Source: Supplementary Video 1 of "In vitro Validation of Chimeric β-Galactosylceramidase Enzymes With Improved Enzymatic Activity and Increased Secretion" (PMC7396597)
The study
The authors build lentiviral vectors carrying normal or modified versions of the mouse lysosomal enzyme GALC, which is deficient in globoid cell leukodystrophy, and test them in cultured mouse neural and blood stem/progenitor cells.

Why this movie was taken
It accompanies the description of the vectors. Living wild-type mouse neural stem/progenitor cells were transduced (multiplicity of infection 100) with a vector encoding GALC with its own signal peptide, fused to mCherry, under the human PGK promoter. Cells were plated on Matrigel-coated glass, grown 48 h in growth medium and filmed in a stage incubator on a confocal microscope (63×). Brightfield (grey) is overlaid with direct mCherry fluorescence (red), which reports the fusion protein; there is no antibody staining. Single panel. The legend gives 2 min of recording and "21 z-stack"; frame interval and how focal planes are ordered are not stated, so some changes between frames may be changes of focus. No clock or scale bar is visible in the frames supplied.

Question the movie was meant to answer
Can mCherry fluorescence be detected directly in the living transduced cells and, if so, where is it and does it change during the recording?

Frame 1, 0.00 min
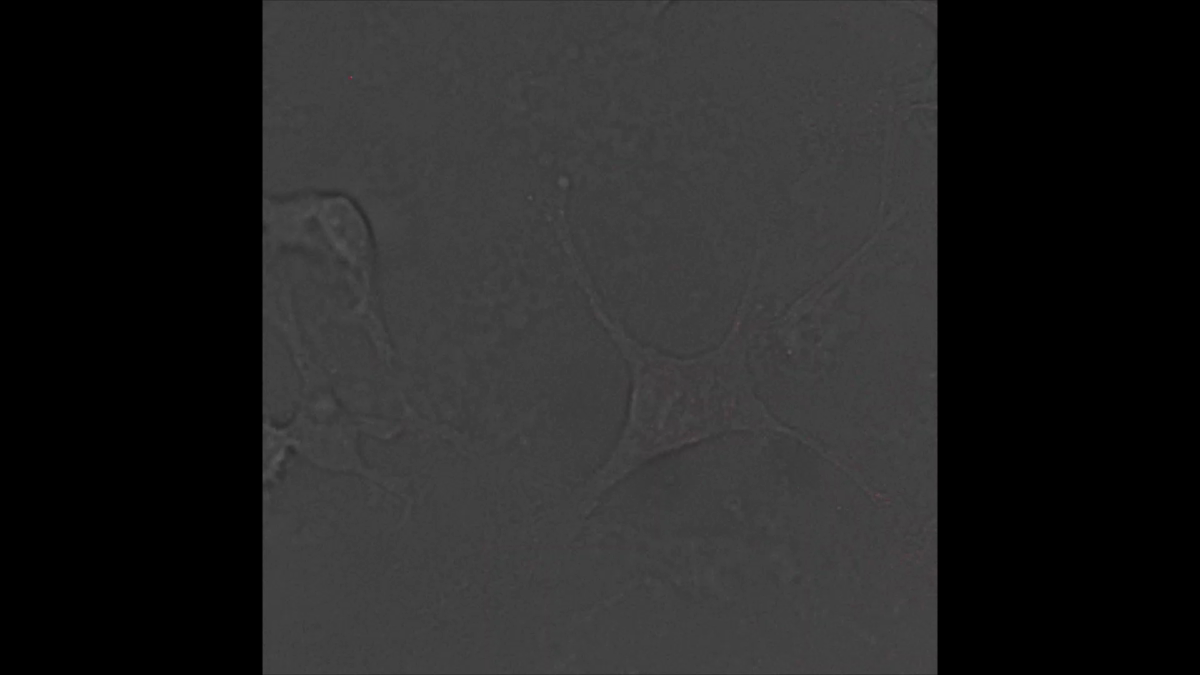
The neural stem/progenitor cells are making a tagged lysosomal enzyme, and at the start its signal is only just detectable. GALC breaks down galactosylceramide and the toxic lipid psychosine. Its signal peptide sends the new protein into the ER, where it is glycosylated; from other work, it then passes through the Golgi and is sorted largely by mannose-6-phosphate receptors to endosomes and lysosomes, while some is secreted and can be taken up by neighbouring cells. These wild-type cells also have their own untagged GALC, so mCherry reports only the vector-derived fusion, or a fragment that keeps mCherry. mCherry tolerates acid, so it can still fluoresce inside lysosomes. The movie asks whether the fusion can be seen in living cells, and whether it moves.

The central cell is well spread on Matrigel, with a broad body and several long, tapering processes that suggest it is healthy and adherent. Weak, grainy mCherry lies in its body, with slightly stronger patches along one edge, at the base of one process and far out along another. That pattern fits protein in the secretory pathway and endolysosomes, but without organelle markers the compartment is a guess. Neighbouring cells show little or no signal, perhaps from lower expression or a different focal plane.

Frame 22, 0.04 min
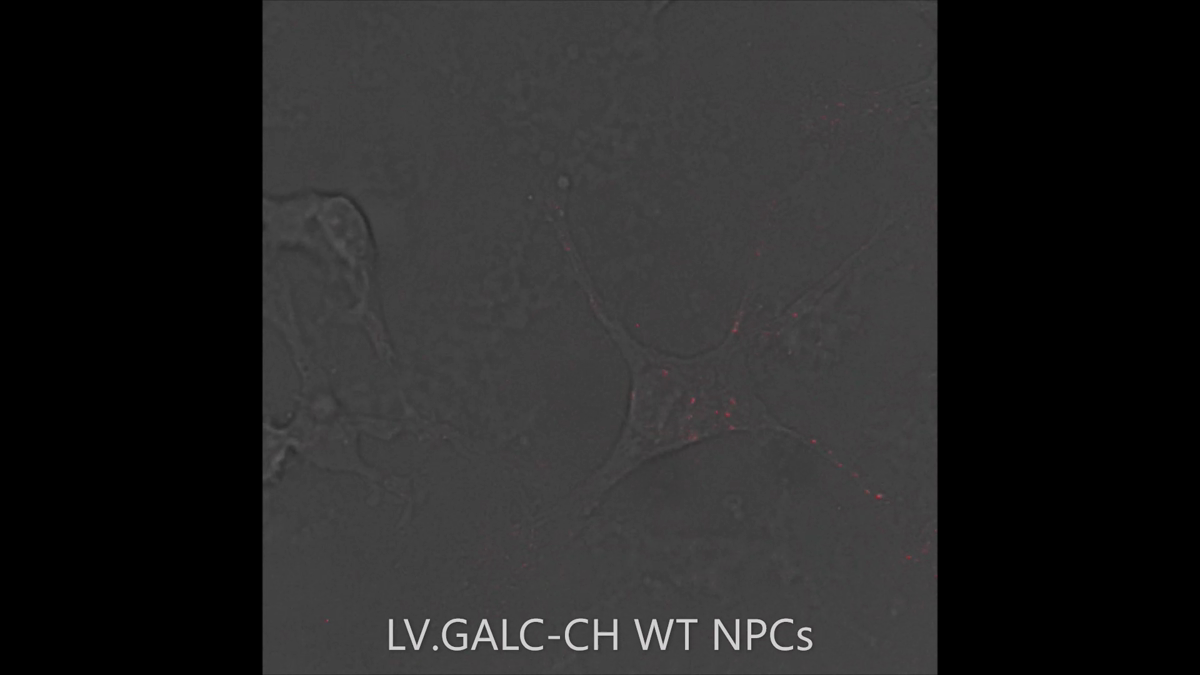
The fusion protein is concentrated in discrete small compartments in the central cell, not spread evenly through its cytoplasm. The earlier grainy mCherry has resolved into sharp puncta in the body, beaded along one process as far as its distal bright spot, and scattered through two others. This is what endosomes, lysosomes or secretory carriers loaded with GALC would look like; their presence far from the body suggests that the cell has sent them out along its processes, probably on microtubules, although no single punctum can be followed travelling here.

The cell cannot have made this much new signal in seconds, because mCherry needs many minutes to fold and mature. Puncta brighten together in the body and processes while the cell's outline stays put, so a shift to a better focal plane is the likeliest cause. Faint puncta now also appear in areas around the central cell, so the earlier lack of signal there was probably partly focus.

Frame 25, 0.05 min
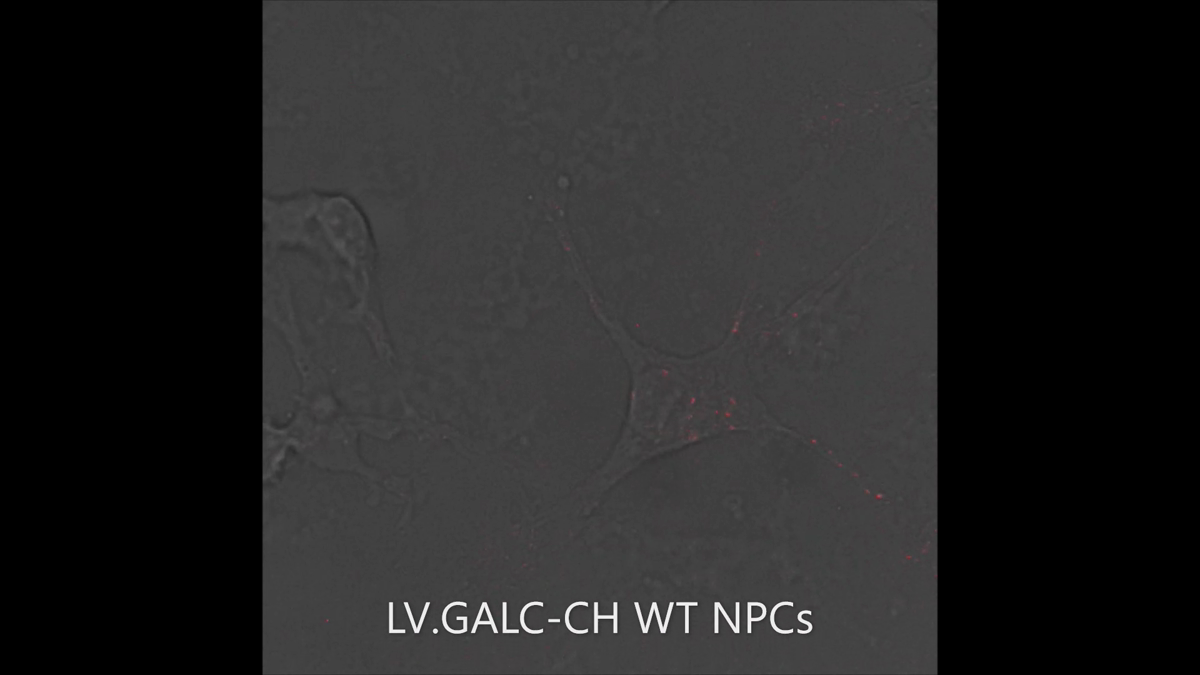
The GALC fusion shows no change over this interval, because these frames are one acquired image held on screen. Each mCherry punctum in the central cell's body, and each bead along its thin process out to the bright distal spot, stays the same down to the background grain, and so does the cell's outline.

The stillness therefore says nothing about whether the compartments are mobile. In other cells, motors carry lysosomes and endosomes at up to about a micrometre per second, in runs broken by long pauses, so movement has to be looked for between separately acquired images. A held image also repeats its own noise, so it cannot show which faint puncta are real. What it does show is location: the fusion sits in small, separate spots in the body and far along a process, as expected for endolysosomes or secretory carriers.

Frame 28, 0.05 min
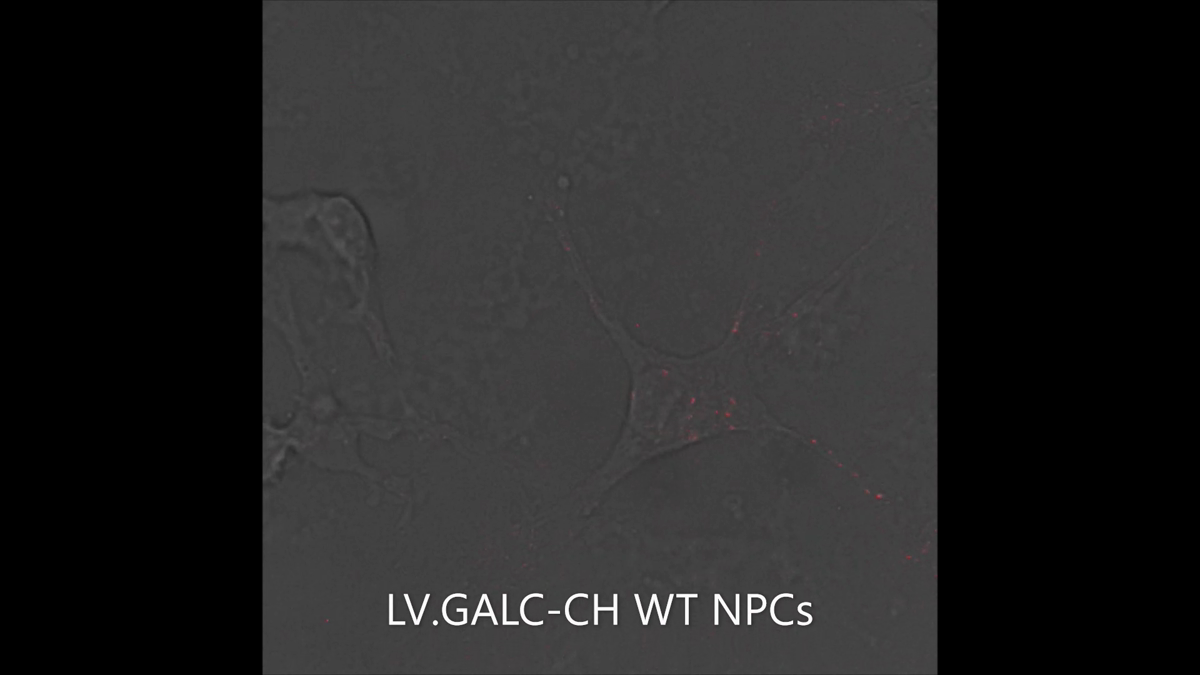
The cell shows no visible change in how it distributes the GALC fusion: the mCherry puncta in its body, at the base of one process and along the thin process to the bright distal spot all stay in place, and the cell's outline is unchanged. Only the overlaid caption moves, so this is still the same held image, and the stillness cannot be read as stalled lysosomes or carriers. The pattern still fits GALC held in vesicles in both the body and processes, but whether those vesicles move remains open.

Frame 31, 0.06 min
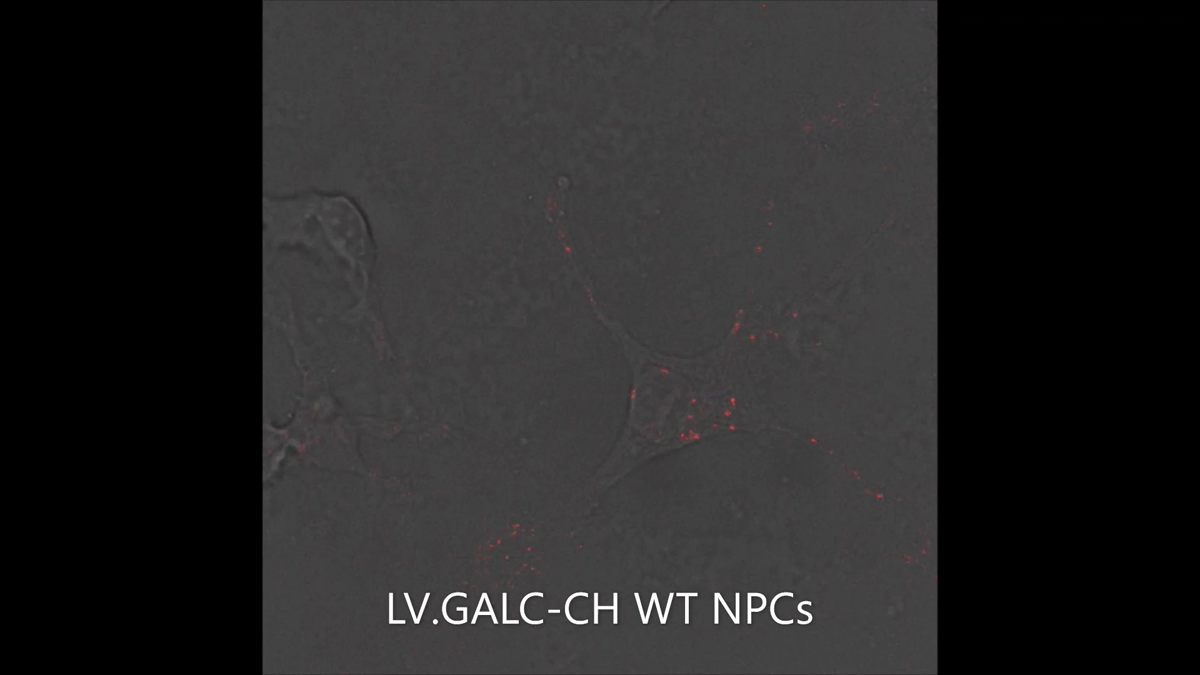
The fusion protein now shows in vesicle-like compartments in more than one cell, so the vector probably reached several cells, although neighbours could also have taken up secreted GALC. A loose group of mCherry puncta has appeared beyond the central cell's lower process, where only faint specks lay before, and weak signal now shows in the cells to the left. In the central cell, puncta stand out more along the lower edge and to one side of a clearer oval area, probably the nucleus; that fits endolysosomes gathered beside it, or the Golgi.

Signal rising in separate cells at once, while the brightfield edges of the lower process fade, points to a new focal plane, not synthesis or transport. This is clearly a newly acquired image, yet many puncta, including the distal spot, recur at the same sites. That now supports real structures rather than noise, though small shifts cannot be separated from focus.

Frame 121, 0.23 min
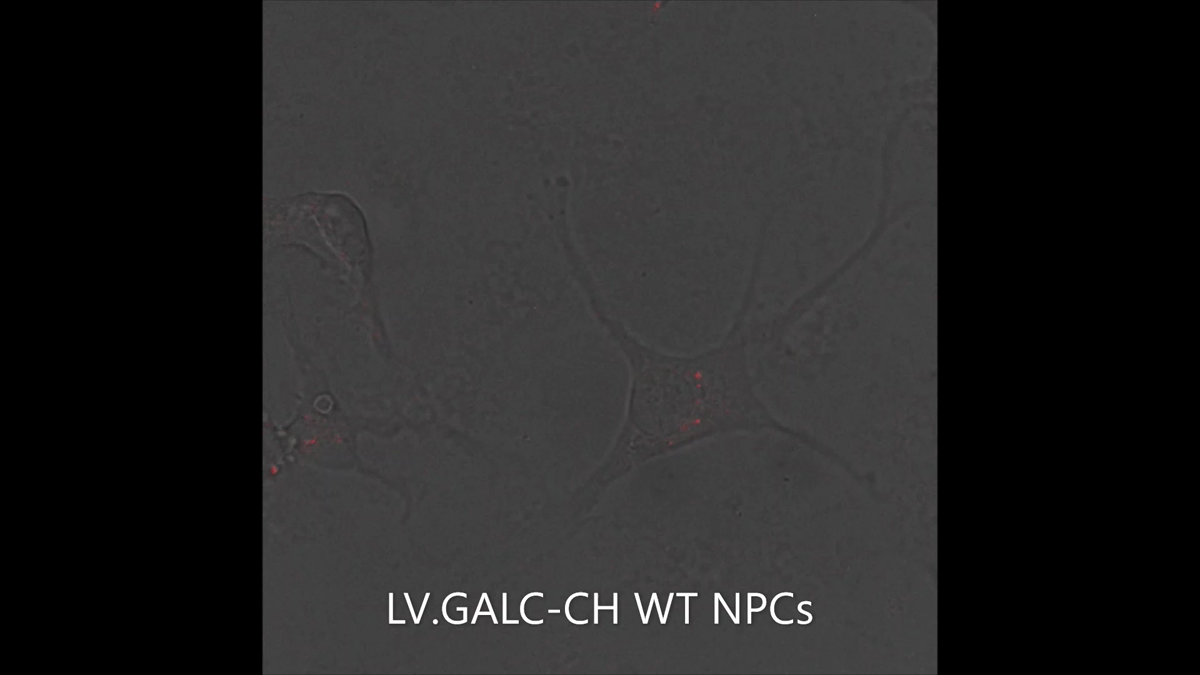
The GALC fusion occupies compartments at different heights in these cells, and the view now seems to climb from the thin processes into the upper part of the cell body. mCherry beads along the processes and the loose group beyond the lower process fade first, while body puncta last longer. Different puncta then stand out, ending as a short arc beside the probable nucleus. This fits endolysosomes clustered near the nucleus, with the Golgi as an alternative.

The processes have not emptied: their outlines stay in place and turn dark in brightfield as the signal goes, which points to focus. Meanwhile, puncta in the neighbouring cells to the left brighten before partly fading. That argues against bleaching or breakdown of the fusion as the main cause, and shows that those neighbours hold more of it than their earlier weak signal suggested. The new body puncta are probably different vesicles, not the earlier ones after transport, although some movement cannot be excluded.

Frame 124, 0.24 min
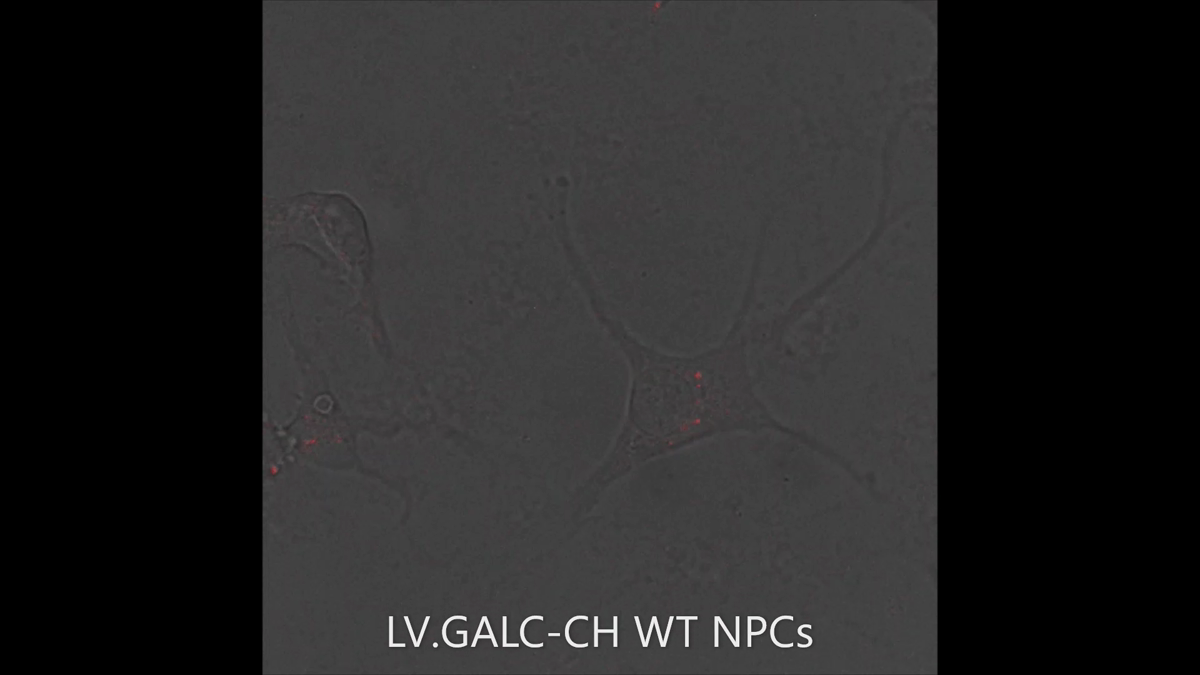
The cells show no visible change in where they hold the GALC fusion. In the central cell, the short arc of mCherry puncta beside the probable nucleus keeps its positions and brightness, as do the puncta in the neighbouring cells to the left, and every cell outline stays still. Only the caption moves, so this is probably one acquired image held on screen. The stillness therefore cannot show that these compartments are anchored near the nucleus, nor that the fusion is stable over this time.

What the image does support is limited to location: at this focal plane, the detectable fusion sits in a few vesicle-sized spots, with little signal over the probable nucleus. That fits an enzyme enclosed in membrane compartments, although endolysosomes and Golgi remain indistinguishable without a marker.

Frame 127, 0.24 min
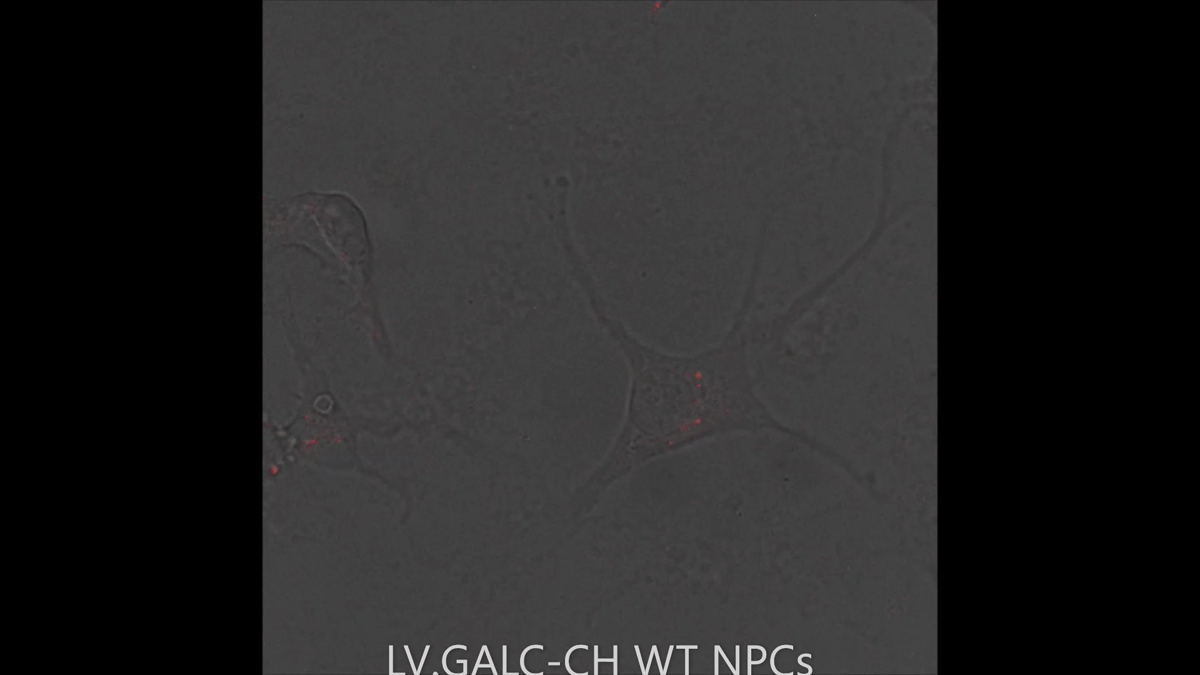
The cells show no visible change in where they hold the GALC fusion: every mCherry punctum in the central cell and its left-hand neighbours keeps its place and brightness, and only the caption slides away. This is probably still the same held image, so it adds no evidence on whether the compartments move or the fusion is stable.

The image does sharpen the location. The central cell's probable nucleus shows as a rounded, granular area with a faint boundary, and the brighter puncta lie just outside it, along one side and in the cytoplasm below, with weaker specks farther out. Lysosomes often gather around the nucleus in other cells, through dynein pulling them toward the microtubule-organising centre, and the Golgi usually sits there too. Either could account for this arc, and one focal plane cannot show whether the cluster extends above or below the nucleus.

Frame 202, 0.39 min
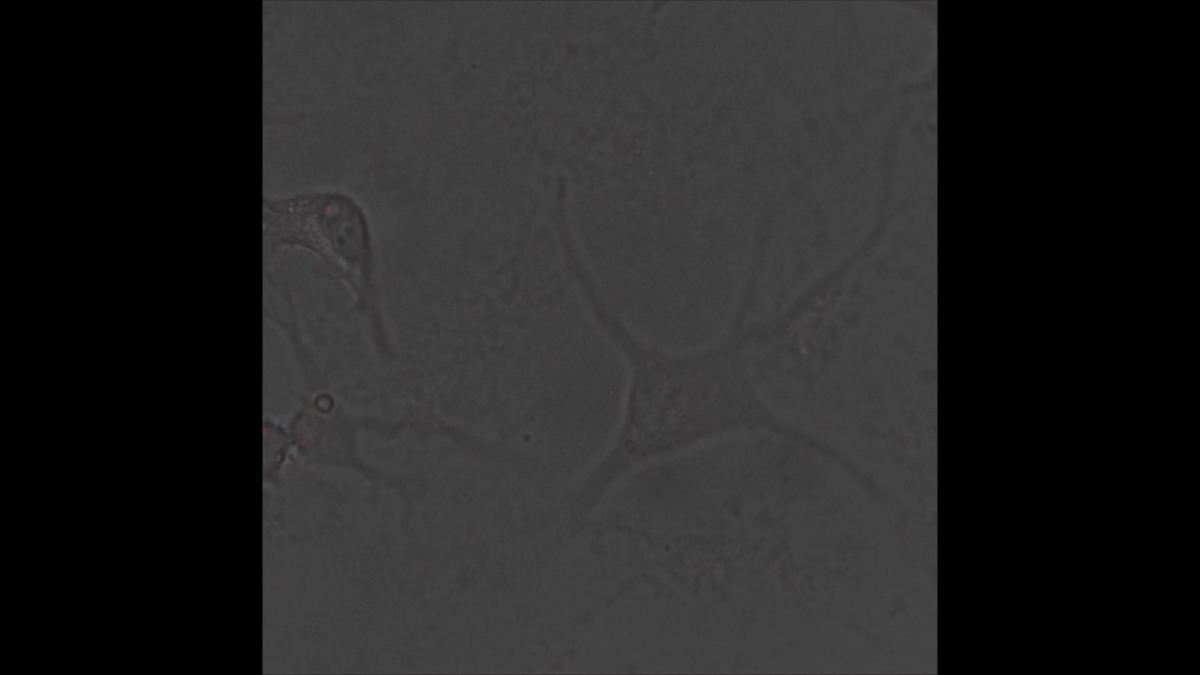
The GALC fusion almost disappears from view in the central cell, probably because the focal plane climbs past its loaded compartments, not because the cell degrades or secretes the enzyme. Its perinuclear arc of mCherry puncta breaks into fainter specks and is nearly gone by mid-interval, while the body and processes keep their shape.

The left-hand neighbours follow a different order. In the lower one, one or two compact puncta brighten as the central cell dims, then fade too. The upper one keeps faint specks, and dark granules, possibly nucleoli, sharpen inside its rounded body, so it probably stands taller on the Matrigel than the flatter central cell. A small round body beside the lower neighbour turns from bright-rimmed to invisible to dark-rimmed, as expected when focus passes through it.

Uniform bleaching would not brighten one cell while dimming another, though it could contribute to the low signal at the end. Puncta returning when focus descends would confirm that the fusion persists.

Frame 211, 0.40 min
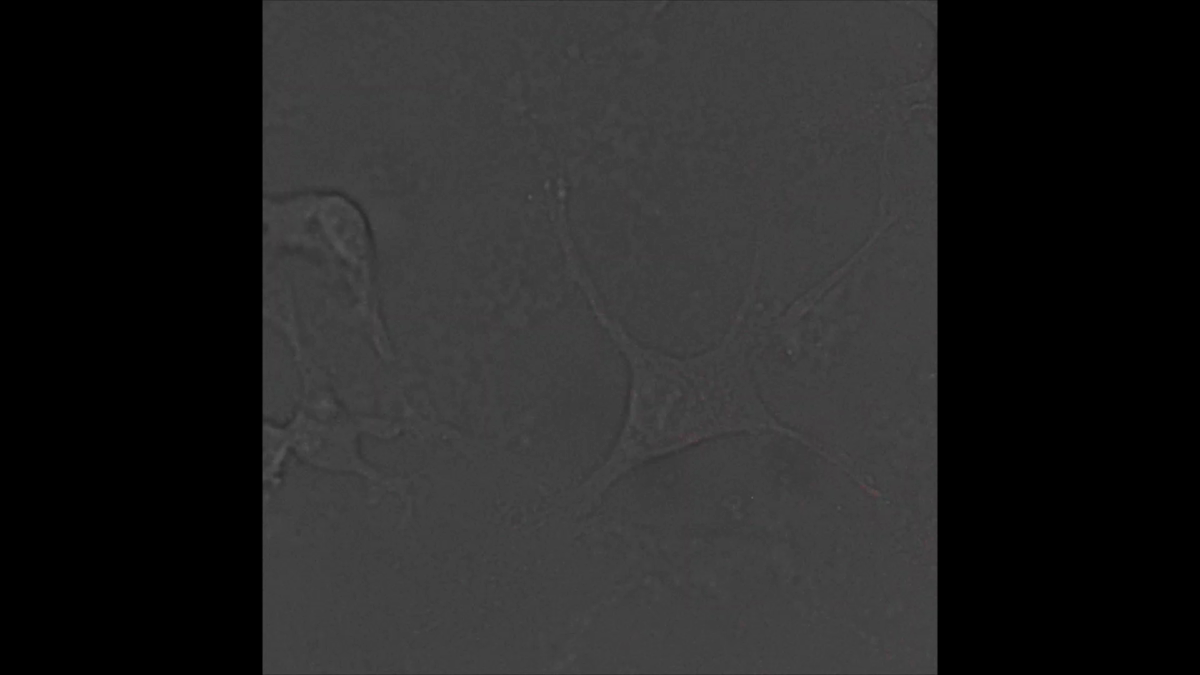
The central cell still holds the GALC fusion far out in its process: mCherry is back near the tip of the lower process and along the lower edge of the body, after almost vanishing. A single frame step is far too short to make new fusion protein or carry it to the tip. The processes sharpen into thin outlines, while the left-hand neighbours lose their puncta, dark granules and dark-rimmed round body, so the view has probably jumped back to the base of the cells, near the Matrigel, to begin another focal series.

This meets the test set earlier: most of the disappearance was focus, not degradation, secretion or complete bleaching. The pattern closely resembles the opening one, with the distal patch at nearly the same site. Fusion-loaded compartments therefore seem to occupy that tip persistently, though individual vesicles could have been exchanged between the two views. The signal is again weak and grainy, so partial bleaching cannot be judged until the brighter planes return.

